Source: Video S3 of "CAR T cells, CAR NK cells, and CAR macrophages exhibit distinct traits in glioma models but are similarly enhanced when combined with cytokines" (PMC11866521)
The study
The authors make mouse and human T cells, natural killer cells and macrophages carrying the same chimeric antigen receptor (CAR), built on NKG2D, which binds several ligands found on glioblastoma cells. They compare these cells in culture and in mouse glioma models.

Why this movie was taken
It is one of a set of live co-cultures comparing T cells with the CAR, T cells with a control receptor lacking the CD3ζ signalling domain, mock-transfected T cells, and tumour cells alone. This one is the CAR condition. Mouse GL-261 glioma cells expressing tdTomato (red) were seeded first; mouse T cells electroporated with mRNA for the CAR and for ZsGreen (green) were then added, at two T cells per tumour cell. ZsGreen marks the transfected T cells and does not report activation. Single panel, MuviCyte microscope, one picture every 10 min; the printed clock runs from 00:20 h to 34:30 h. Scale bar 100 µm.

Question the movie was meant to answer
Does the area covered by glioma cells change over time with CAR T cells present, and how do the two cell types behave together?

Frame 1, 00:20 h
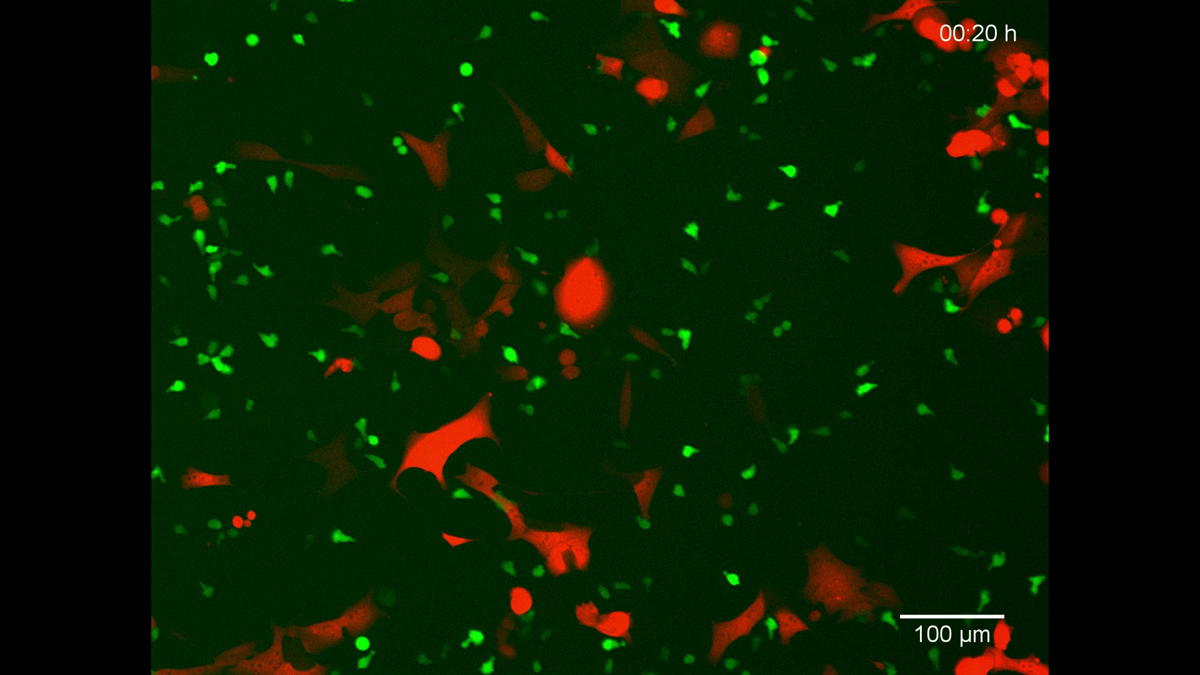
Two cell populations share this dish: adherent GL-261 glioma cells, filled with tdTomato, and mouse T cells carrying mRNA for the NKG2D-based CAR and ZsGreen. NKG2D recognises stress-induced ligands, in mice the RAE-1, H60 and MULT1 families. In other CAR T cells, ligand binding signals through CD3ζ, halts migration, builds a synapse and directs perforin and granzymes into the target. The movie tests whether that recognition costs the glioma cells their territory. The mRNA is not replicated, so CAR and ZsGreen should both dilute and decay with time.

At 00:20 h the T cells are mostly still dispersed. They are small, and many are teardrop-shaped with a tapered end, the polarised form of crawling lymphocytes, so they are probably already searching. A few touch glioma cells, but one frame cannot separate a synapse from a chance encounter.

Most glioma cells remain well attached: spread, polygonal or spindle-shaped, with concave edges pulled taut between adhesions and some long thin processes. Their uneven tdTomato probably reflects differing expression and cell thickness. Some are already rounded, and small tdTomato-filled bodies lie nearby; these may be dividing, poorly attached or dying cells. So early after T cell addition, they cannot simply be credited to CAR killing.

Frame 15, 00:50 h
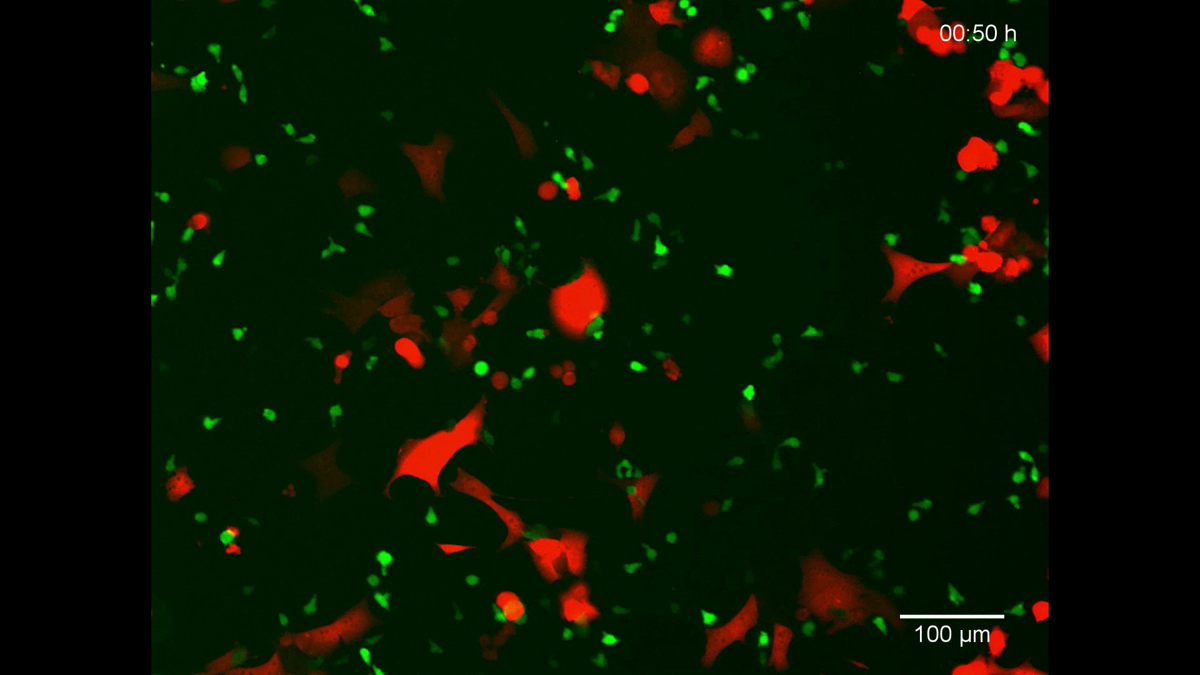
The T cells have moved from searching to engaging, and several glioma cells are losing their grip on the dish. Most T cells change position within 10 min, confirming the crawling inferred earlier, but some now linger: one or more reach the large tdTomato-bright cell by 00:30 h and press against its margin at 00:50 h, while another stays over the narrow junction of two elongated cells, which remain joined.

Meanwhile, thin, dim spindle cells retract into compact bodies: one near the centre by 00:30 h, and a neighbour that becomes small and lumpy by 00:50 h. In other cytotoxic T cell systems, granzyme-driven caspase activation dismantles adhesions and contracts actomyosin this quickly, so early CAR killing is plausible, and shrinkage with lumpiness favours death in the second cell. The first stays smooth, so its retraction could also be transient.

Farther up, two neighbouring cells also round with T cells against them. One of them, a flat cell until 00:40 h, becomes a smooth, well-filled sphere at 00:50 h, which fits rounding for mitosis at least as well as death. Not every collapse has a visible T cell contact, and no death marker is present. The broad, well-spread cells largely hold their territory.

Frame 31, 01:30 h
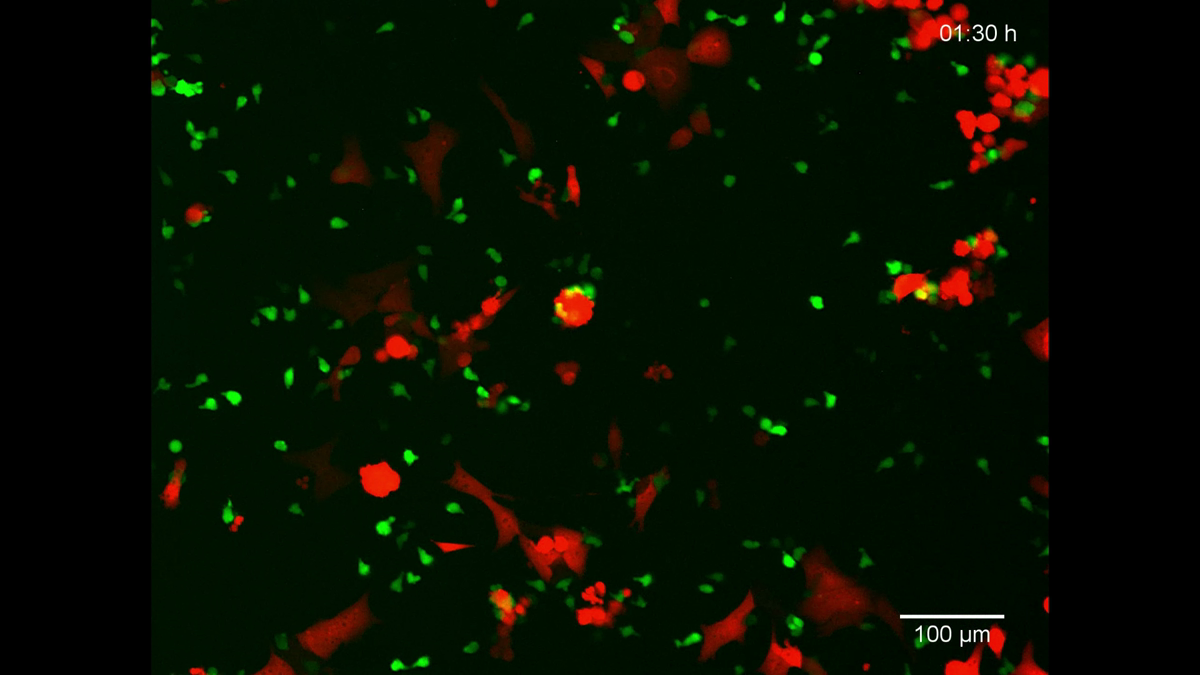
Well-spread glioma cells now give way too: T cells dock, the tumour cell holds for tens of minutes, then it collapses within about 10. The large tdTomato-bright cell has T cells over its body by 01:10 h, is round at 01:20 h, and at 01:30 h is shrunken and knobbly with more T cells crowding its edge. The broad elongated cell with concave edges meets T cells at its tip and then its lower margin, narrows by 01:20 h, and is a blebbed ball at 01:30 h, pulled toward one end.

Contact, delay, then blebbing fits CAR-triggered granule killing. In other apoptotic cells, caspase-cut ROCK1 drives actomyosin contraction and blebbing (PMC8087448), and adhesion proteins are probably cut too. Overlapping signals probably mean T cells lying over or under the target. A lower neighbour breaks into fragments by 01:10 h.

Farther up, a glioma cell divides with a T cell beside it. The smooth sphere holds until 01:10 h, is two equal spheres at 01:20 h, and both daughters flatten and spread by 01:30 h, while its neighbour lengthens again. T cell contact therefore did not stop mitosis here. The thin central spindle that had retracted also extends again by 01:20 h, so neither rounding was death. Other spread cells persist, so killing remains patchy.

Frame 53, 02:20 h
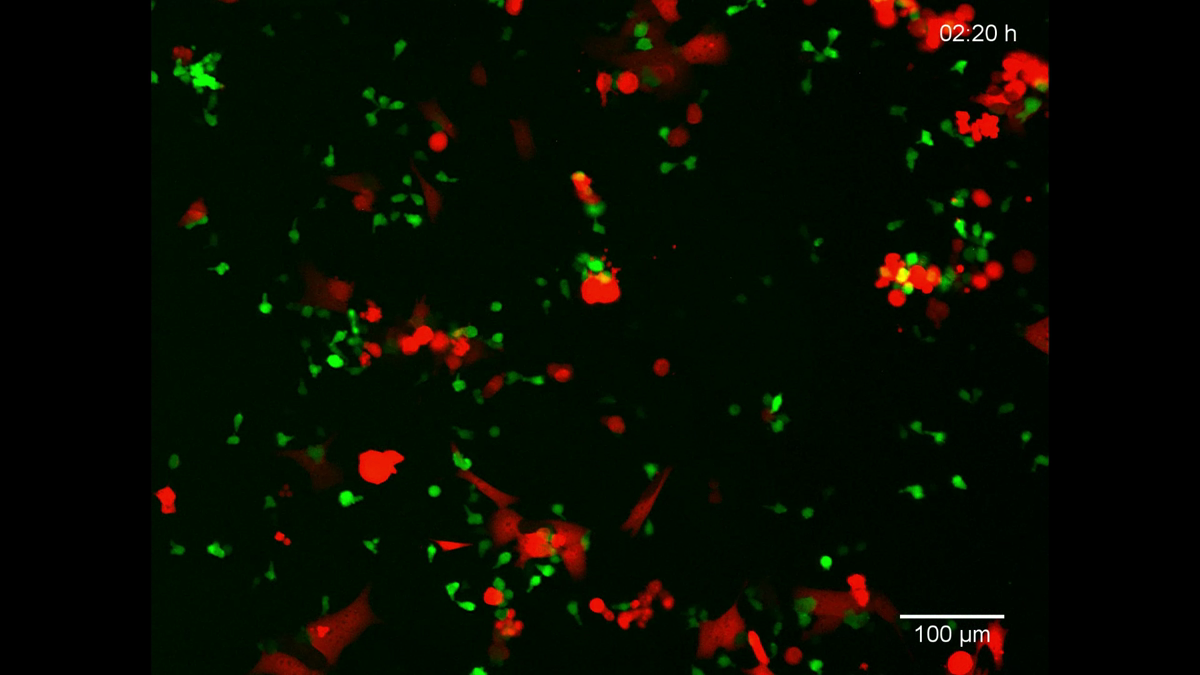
CAR T cells now dismantle the territory of broad glioma cells, and gather in groups rather than attacking singly. Toward the upper left, two polygonal cells narrow by 01:50–02:00 h as T cells collect around them, ending as thin spindles and compact bodies. The large dim cell below pulls in along its T cell-lined margin, and the broad cell beside the scale bar loses its upper edge within 10 min. Local accumulation may reflect retention at ligand-bearing targets, or chemokines such as CCL3 and CCL4, which drive T cell swarming in other systems (PMC7669268).

The freshly divided daughters do not keep their ground: T cells settle on them and their neighbour from 01:40–01:50 h, and by 02:20 h only a compact, T cell-contacted body is left. The central, T cell-covered target keeps its attackers and sheds small tdTomato-filled fragments, strengthening the case for death. A large lobed cell to its lower left instead pushes out and reshapes lobes for 50 min, with only intermittent T cell contact. It stays tdTomato-filled, so its membrane has probably not ruptured.

The thin central spindle rounds again by 02:00 h without visible contact, its second such retraction, so shape alone cannot assign a loss to CAR killing.

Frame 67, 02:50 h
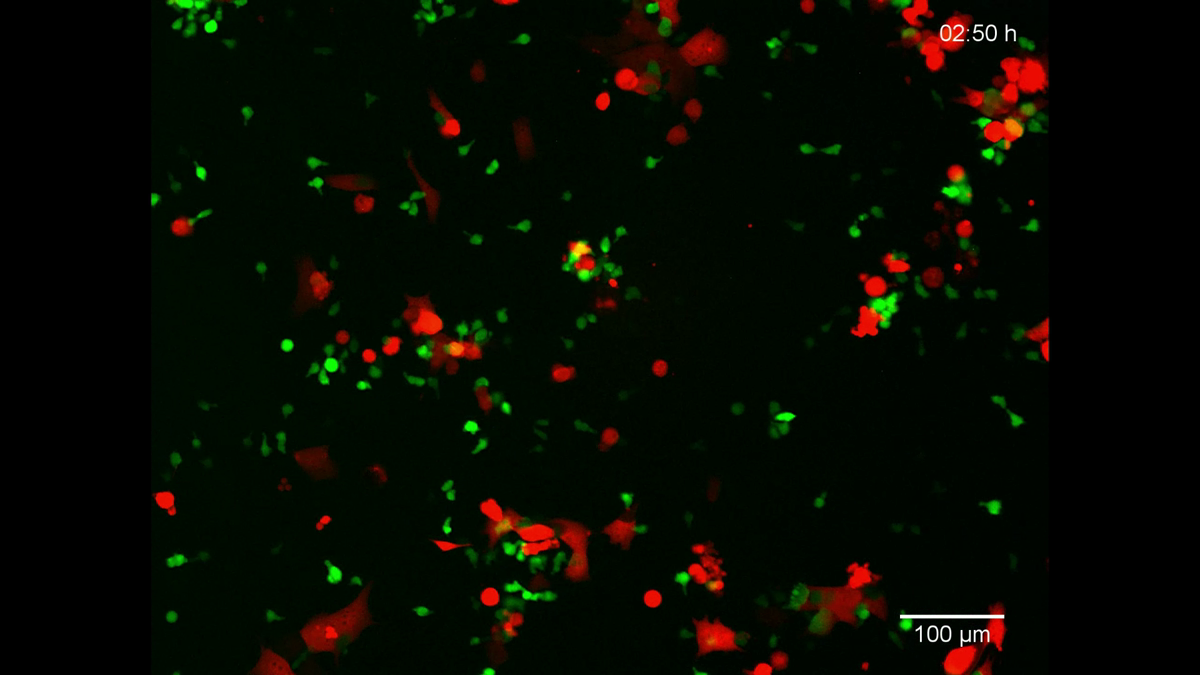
Dying glioma cells now pass from blebbing to what looks like membrane rupture. The lobed cell at lower left, still tdTomato-filled at 02:20 h, draws in its lobes, becomes a smooth sphere by 02:30 h, holds through 02:40 h, then loses nearly all signal by 02:50 h. The central T cell-covered target follows the same course. Small dim remnants stay where both stood, and for that one picture a faint, diffuse tdTomato haze lies beside the central site, as expected if cytosol had just escaped and was still spreading. Lysis is therefore the better reading, although detachment of part of either body remains possible. In other killer-cell systems, perforin damage, secondary necrosis or gasdermin E pores can produce such swelling and loss.

New targets keep collapsing: the lower spindle contracts into a compact, jagged body by 02:40 h and has a T cell at its edge at 02:50 h. T cells regroup at a neighbouring compact central target, and in the right-hand cluster they shift together with rounded tumour cells, probably dragging loosely attached ones. Several broad cells still hold, including some with T cells on them.

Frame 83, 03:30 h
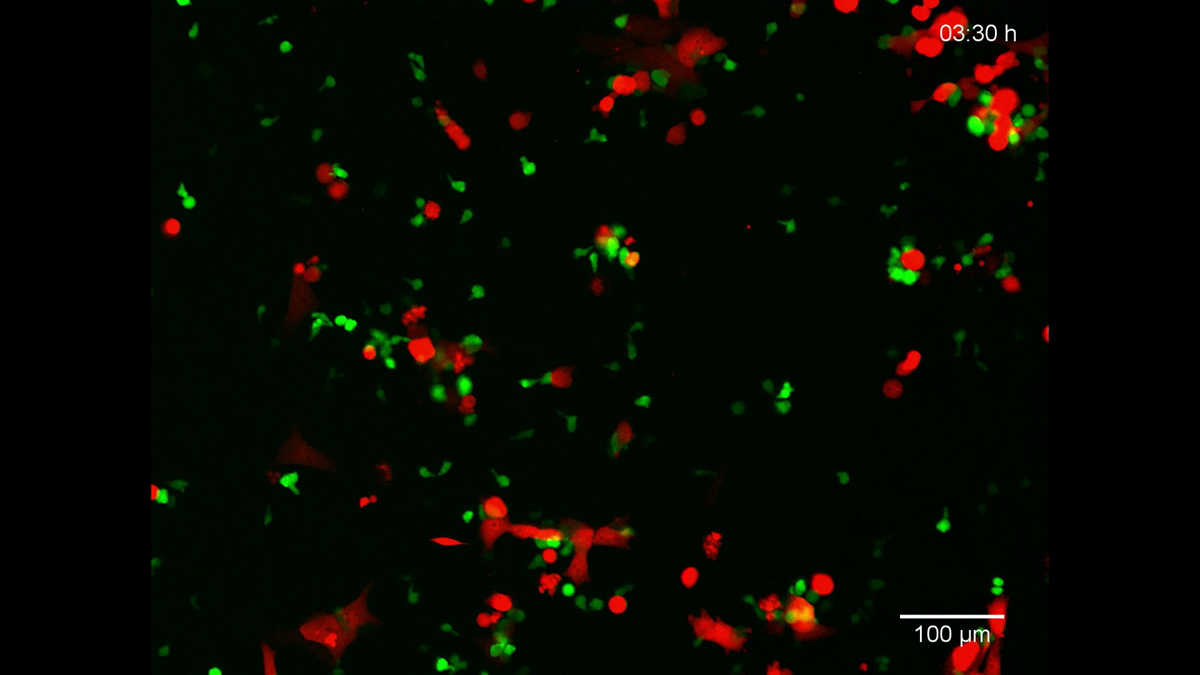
CAR T cells are now finishing off the thin, weakly attached glioma cells and breaking into the remaining broad ones. In the upper left, the dim elongated cell rounds by 03:10 h and the spindle beside it shrinks to a ball by 03:20–03:30 h, each with T cells in contact; a third spindle becomes a beaded string with a T cell on it, suggesting fragmentation. The broad cell beside the scale bar draws into a body with a trailing tail by 03:10–03:20 h, then is compact and T cell-covered at 03:30 h. The tail was probably a last adhesion giving way.

In the right-hand cluster, a jagged body smooths into a sphere, and of two touching spheres at 03:10 h only one remains in the T cell rosette at 03:30 h. Lysis fits, but these loose cells drift, so detachment is possible.

Resistance remains uneven: the lower-left broad cell holds, a dim polygonal cell re-tensions its edges, and the lower central chain stays spread despite T cells beneath it.

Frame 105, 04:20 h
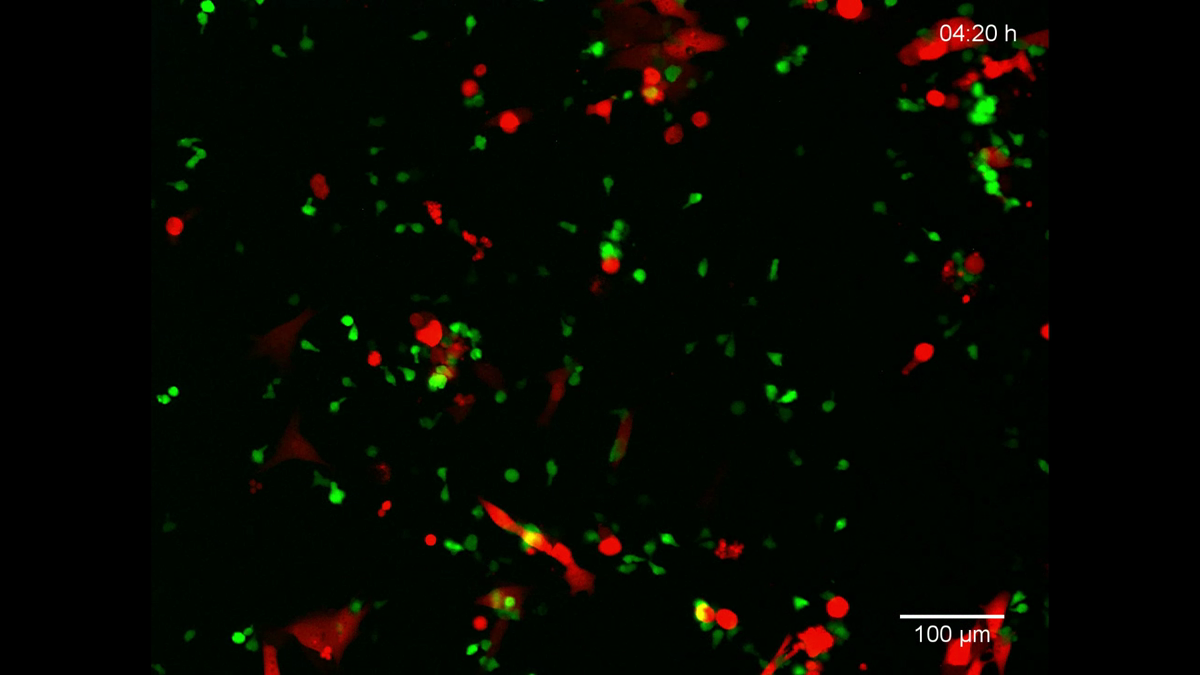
CAR T cell crowds now finish targets and break up, while some compact glioma cells regain their footing. In the right-hand rosette, the last sphere disappears between 03:30 and 03:40 h, leaving a dim residue and small fragments beside T cells that stay bunched, so lysis is favoured over drift. The bunch and its residue then shift together by roughly 50–80 µm between pictures, as a loosely anchored clump would. By 04:10 h the bunch is no longer recognisable beside the residue. Where its members went is unknown, because T cells cannot be traced individually at 10 min intervals.

Farther up, a dim spread cell gains T cells by 03:50 h, narrows by 04:00 h and is compact with a T cell chain at 04:20 h. The lower central chain, long resistant, separates by 04:10 h and loses its right arm, with a rounded body nearby at 04:20 h.

Two compact cells near the centre instead elongate again despite adjacent T cells. I therefore overstated compactness as a sign of death: some targets probably survive sublethal hits, or rounded for other reasons.

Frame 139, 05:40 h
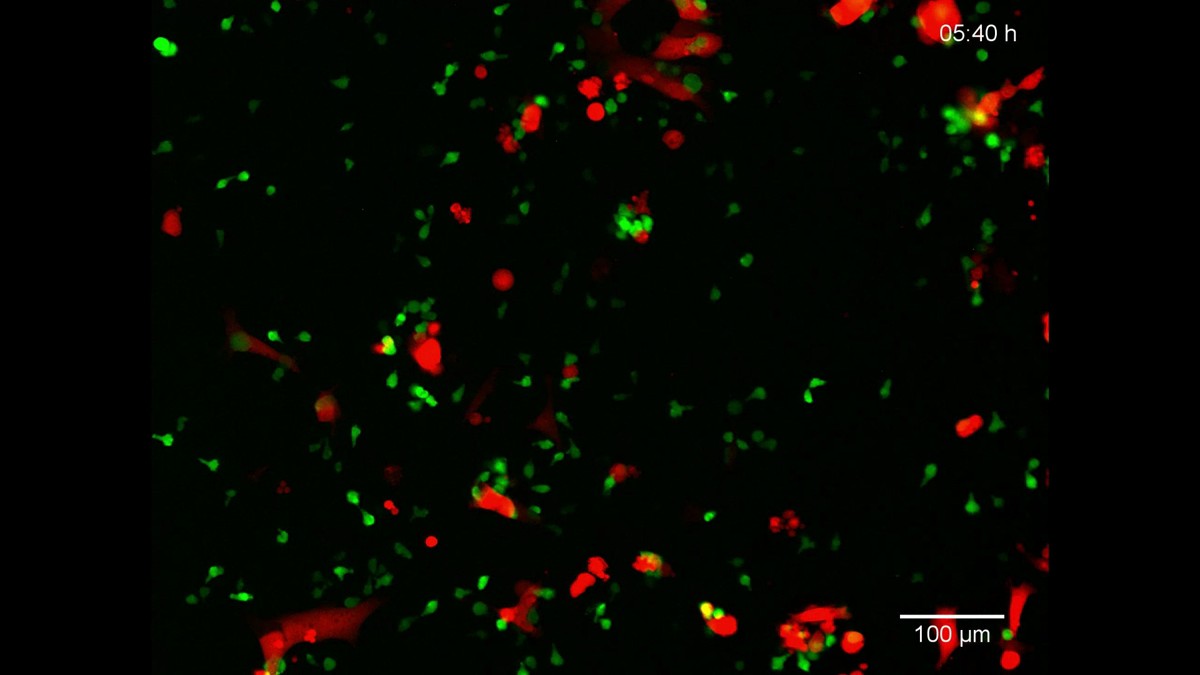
CAR T cells finally break the long-resistant lower central chain. It still spans its full length at 04:30 h with T cells packed over its middle, and by 04:50 h it has recoiled into separate compact bodies. Adhesions under tension probably failed once several attackers had accumulated, as expected if sublethal hits add up, which other cytotoxic T cells have been shown to do. One remnant stays bright, holds a T cell cluster and shows a faint tail at 05:40 h, so its death is unproven.

The central rosette has reduced a smooth sphere to fragments by 05:40 h, and its T cells are still bunched there, whereas the earlier right-hand group left.

Outcomes still diverge. A thin central spindle resolves into two rounded bodies by 05:00 h; the lower flattens again by 05:40 h, while the upper stays round with T cells attached. A dim triangular cell to the left contracts into a T cell-covered body. The lower-left broad cell persists, perhaps through lower ligand display or fewer effective contacts.

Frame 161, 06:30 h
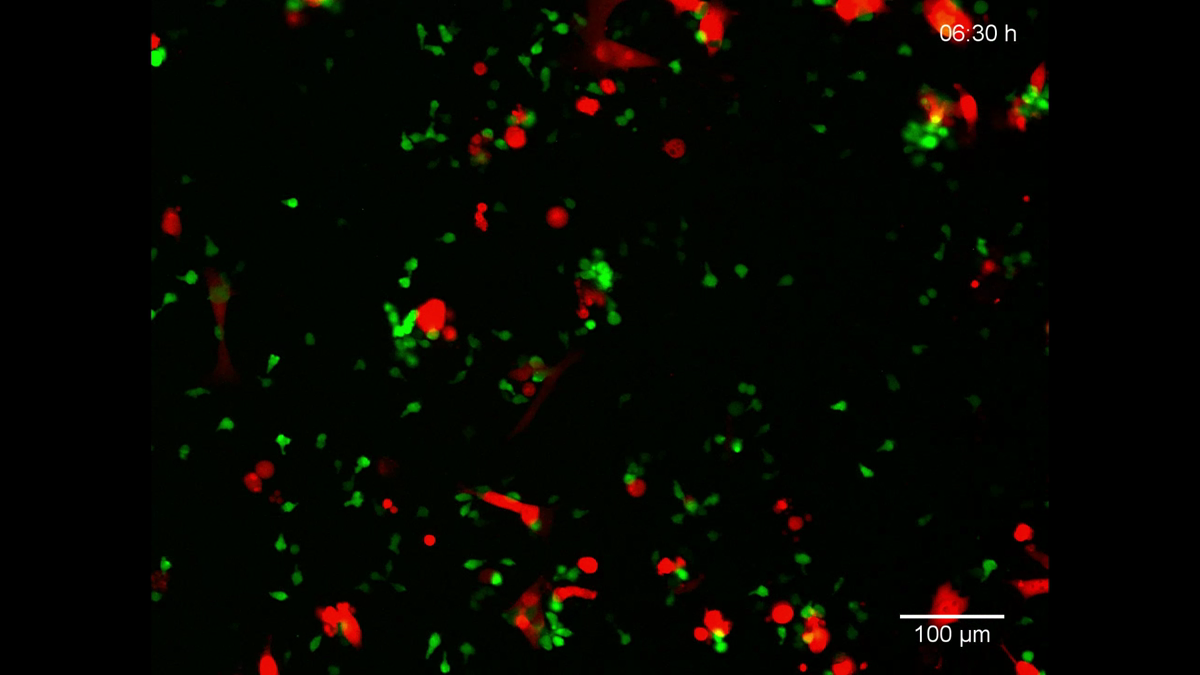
CAR T cells bring down another long-resistant glioma cell, but the remaining spread cells do not fall together. The lower-left broad cell is still spread at 05:50 h, narrows at 06:00 h and is a lumpy body by 06:10 h. Few T cells are visible on it then, so accumulated earlier hits or delayed apoptosis could explain the rounding, but CAR killing is unproven. At the top, the sheet of dim cells splits between 06:20 and 06:30 h, leaving its pieces still attached.

Elsewhere territory is held or regained. A dim cell toward the left edge stays long and taut with a T cell over it, and near the scale bar a body spreads into a broad cell by 06:20–06:30 h. The bright remnant of the lower chain stretches into a rod by 06:10–06:30 h as its T cell cluster thins, and the dim central triangular cell becomes a long spindle.

In the central rosette, T cells loosen around separated debris at 06:10–06:20 h, then bunch beside it again, so remnants may still hold them. The T cell-covered body at left becomes two similar spheres, through division or fragmentation.

